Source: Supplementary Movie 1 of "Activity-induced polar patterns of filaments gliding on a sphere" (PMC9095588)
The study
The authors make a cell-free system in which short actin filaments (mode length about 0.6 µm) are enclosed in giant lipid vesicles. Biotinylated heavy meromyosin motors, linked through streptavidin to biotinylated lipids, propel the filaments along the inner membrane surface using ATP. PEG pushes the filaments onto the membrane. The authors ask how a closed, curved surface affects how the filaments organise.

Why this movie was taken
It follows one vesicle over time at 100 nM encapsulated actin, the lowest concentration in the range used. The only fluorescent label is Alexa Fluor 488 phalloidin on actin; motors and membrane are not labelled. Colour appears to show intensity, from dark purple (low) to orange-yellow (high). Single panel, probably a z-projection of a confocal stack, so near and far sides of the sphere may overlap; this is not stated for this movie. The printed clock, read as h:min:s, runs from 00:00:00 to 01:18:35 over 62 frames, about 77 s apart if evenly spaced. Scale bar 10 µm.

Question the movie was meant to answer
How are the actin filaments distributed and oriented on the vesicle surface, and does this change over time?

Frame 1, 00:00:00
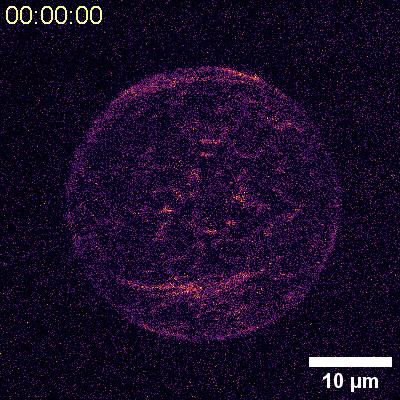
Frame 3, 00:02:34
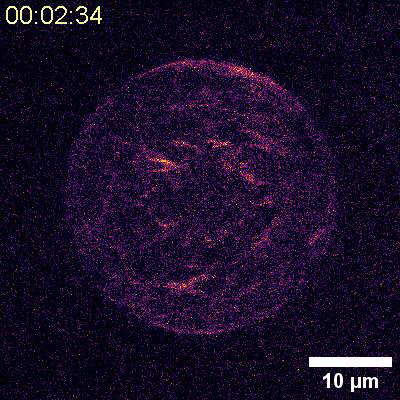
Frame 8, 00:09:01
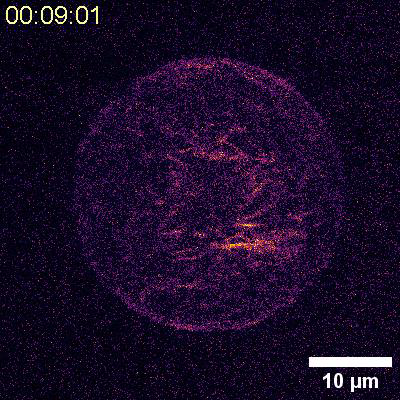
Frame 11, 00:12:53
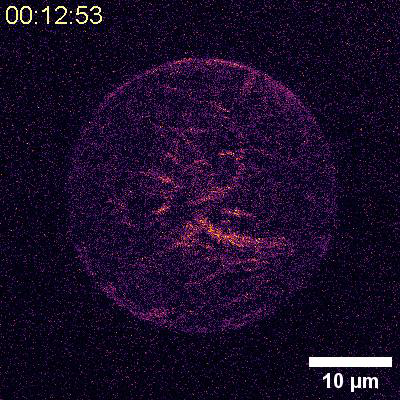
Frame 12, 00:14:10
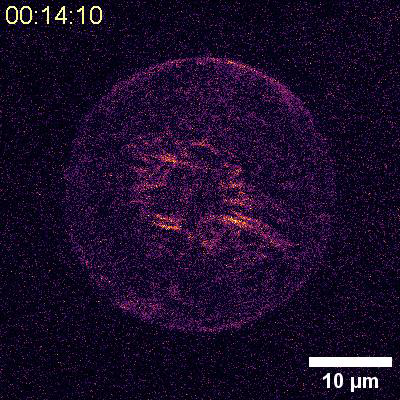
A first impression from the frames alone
Patterns may last longer because the motors slow, not only because order builds. Seen and measured in the notes: early streams rearrange within one or two frames, while late frames closely resemble each other (successive-frame correlation about 0.4 rising to 0.8) with little change in total actin signal. The notes attribute this to crowding and alignment. Established: myosin gliding slows as ATP falls or ADP accumulates, and ATP-free heads bind actin tightly. Motors can also lose activity or suffer light damage. Inference: with a finite internal ATP supply over 79 minutes, slower gliding or rigor-like crosslinking could stabilise hubs and raise the correlation. Late streams still rearrange, so any slowing would be partial. Brighter, denser structures also raise correlation simply by reducing relative noise. Whether this vesicle contained ATP regeneration is not stated in the background.

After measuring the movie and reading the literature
Actin patterns persist longer; streams may also slow
Actin patterns in this vesicle become longer-lived over 79 minutes, and in both vesicles filmed at this actin concentration the trackable features look slow at the end, but one of them had already become persistent before slowing and a third vesicle showed no slowing over 87 minutes, so a general running-down of the motors is unlikely.

The test that would settle the question, single-filament speed early and late with ATP varied, cannot be done with these movies; the cause is inferred.

The observation holds in this vesicle. After centring and noise correction, successive-frame similarity at about 1 um rises from 0.50 in the first quarter to 0.88 in the last, and uncorrected values are almost the same, so brighter structures do not create the trend. Actin signal is not quite constant; it ends 40-50% higher. At the finest scale similarity reaches only 0.16 and is nearly lost within five minutes. The late hub looks like a lasting traffic pattern rather than a frozen network, though the jammed movie SM8 also has low fine-scale similarity, so this argues only moderately against rigor.

The vesicles held 4 mM ATP with a regeneration system and an oxygen scavenger, which makes ATP exhaustion unlikely.

Two other movies gave usable speeds to their end, and they disagree. In SM2, also at 100 nM, similarity rises from 0.33 to 0.81 when one large stream forms, while feature speed stays at 38 and 36 nm/s (6 and 10 frame pairs). Ordering can therefore lengthen pattern life without detectable slowing. Later, SM2 features slow to about 21 nm/s (p=0.0004), and over the whole movie similarity and speed are strongly anticorrelated (rho -0.73); this favours the slowing idea, although slower features correlate more by construction. In SM3, at 150 nM, speed does not fall over 87 minutes (43 nm/s before 35 min, 50 after) and persistence does not rise lastingly; few windows match, so its speeds are rough.

In SM1 itself, late features move at about 12-15 nm/s. The early speed is close to chance level, and early estimates at longer lags are no faster, so slowing in this vesicle is not shown. SM5, SM7 and SM8 could not be followed well enough.

The paper (Figs 1-5 viewed) plots steady stream speeds for 30 min only (Supp. Fig. 6) and attributes slowing to jamming at 5-10 nm/s. It counts no jammed vesicles at 100 nM, so obstruction in SM1 is my inference.

My reading: ordering and mutual obstruction mainly explain SM1 (about 70%), a global motor decline about 10%. Slowing is seen with a good baseline in one vesicle and is absent in one. The open point is why SM2 slows after 35 minutes.

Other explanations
1. ATP exhaustion or rigor (about 3%). For: late slow features in SM1 and SM2. Against: 4 mM ATP plus creatine phosphokinase (18 U/mL) and 9 mM creatine phosphate; SM3 does not slow by 87 min; at 100 nM actin, demand at an assumed 10 per second per bound head is under 5 mM in 79 min (inference); fine texture still turns over.
2. Motor inactivation or light damage in individual vesicles (about 7%). For: SM2 slows without a contrast change. Against: oxygen scavenger and dead-head removal; no slowing in SM3. Untested directly.
3. Local obstruction or jamming: the paper measures 5-10 nm/s when jammed against 40-50 free. SM1 late, about 12-15 nm/s, lies between, nearer the jammed range, and streams meet at a hub. Against: the paper counts 0 jammed vesicles at 100 nM (34 vesicles; Fig. 2g). Part of the best explanation.
4. Signal-to-noise: rejected.
5. Early vesicle rotation: translation removed; rotation cannot be excluded because the membrane is unlabelled (about 10%).
6. Tracker bias towards slow outlines at 62-77 s per frame: likely contributes. In SM3 the hit rate is only 10-20%, so random matches may push its speeds upward.

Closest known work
Nearest: PMC9095588, the source itself (opened, read in passages): same system, attributes slowing to collisions and jamming, steady stream speed over 30 min. Left as new: noise-corrected persistence curves, and feature speeds after 30 min in SM2 (falls) and SM3 (does not).
PMC6610617 (opened in passages): microtubules on membrane-bound kinesin; gliding speed increases with ATP, no time dependence of velocity observed. Same: membrane-anchored motors, ATP-dependent speed. Differs: kinesin, flat bilayer, no collective pattern.
PMC4995457 and PMC6494787 (not opened, abstract openings only): HMM motility at varied ATP and dead-head removal, on a surface; no pattern lifetime.
The source's ref. 17 on planar membranes was not found in the searches, so overlap with it is unchecked.

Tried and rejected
- Signal-to-noise explanation: rejected.
- General slowing across vesicles: not supported; SM3 does not slow.
- First all-movie script gave no output, replaced by checks. Two tracking scripts crashed part-way (a check at SM8, a check at SM7); only completed output is used.
- SM5 as a late-speed control failed: too few textured windows after about 20 min. SM7 had 1-16 hits per epoch.
- SM8 as a positive control for high fine-scale persistence failed (0.09-0.20 at 104 s).
- SM1 early speed: not reliably measurable; lag-2 and lag-3 values contradict a fast early speed.
- SM3 circle centre was fitted off by several pixels on the average image and corrected frame by frame; its hit rate is low.

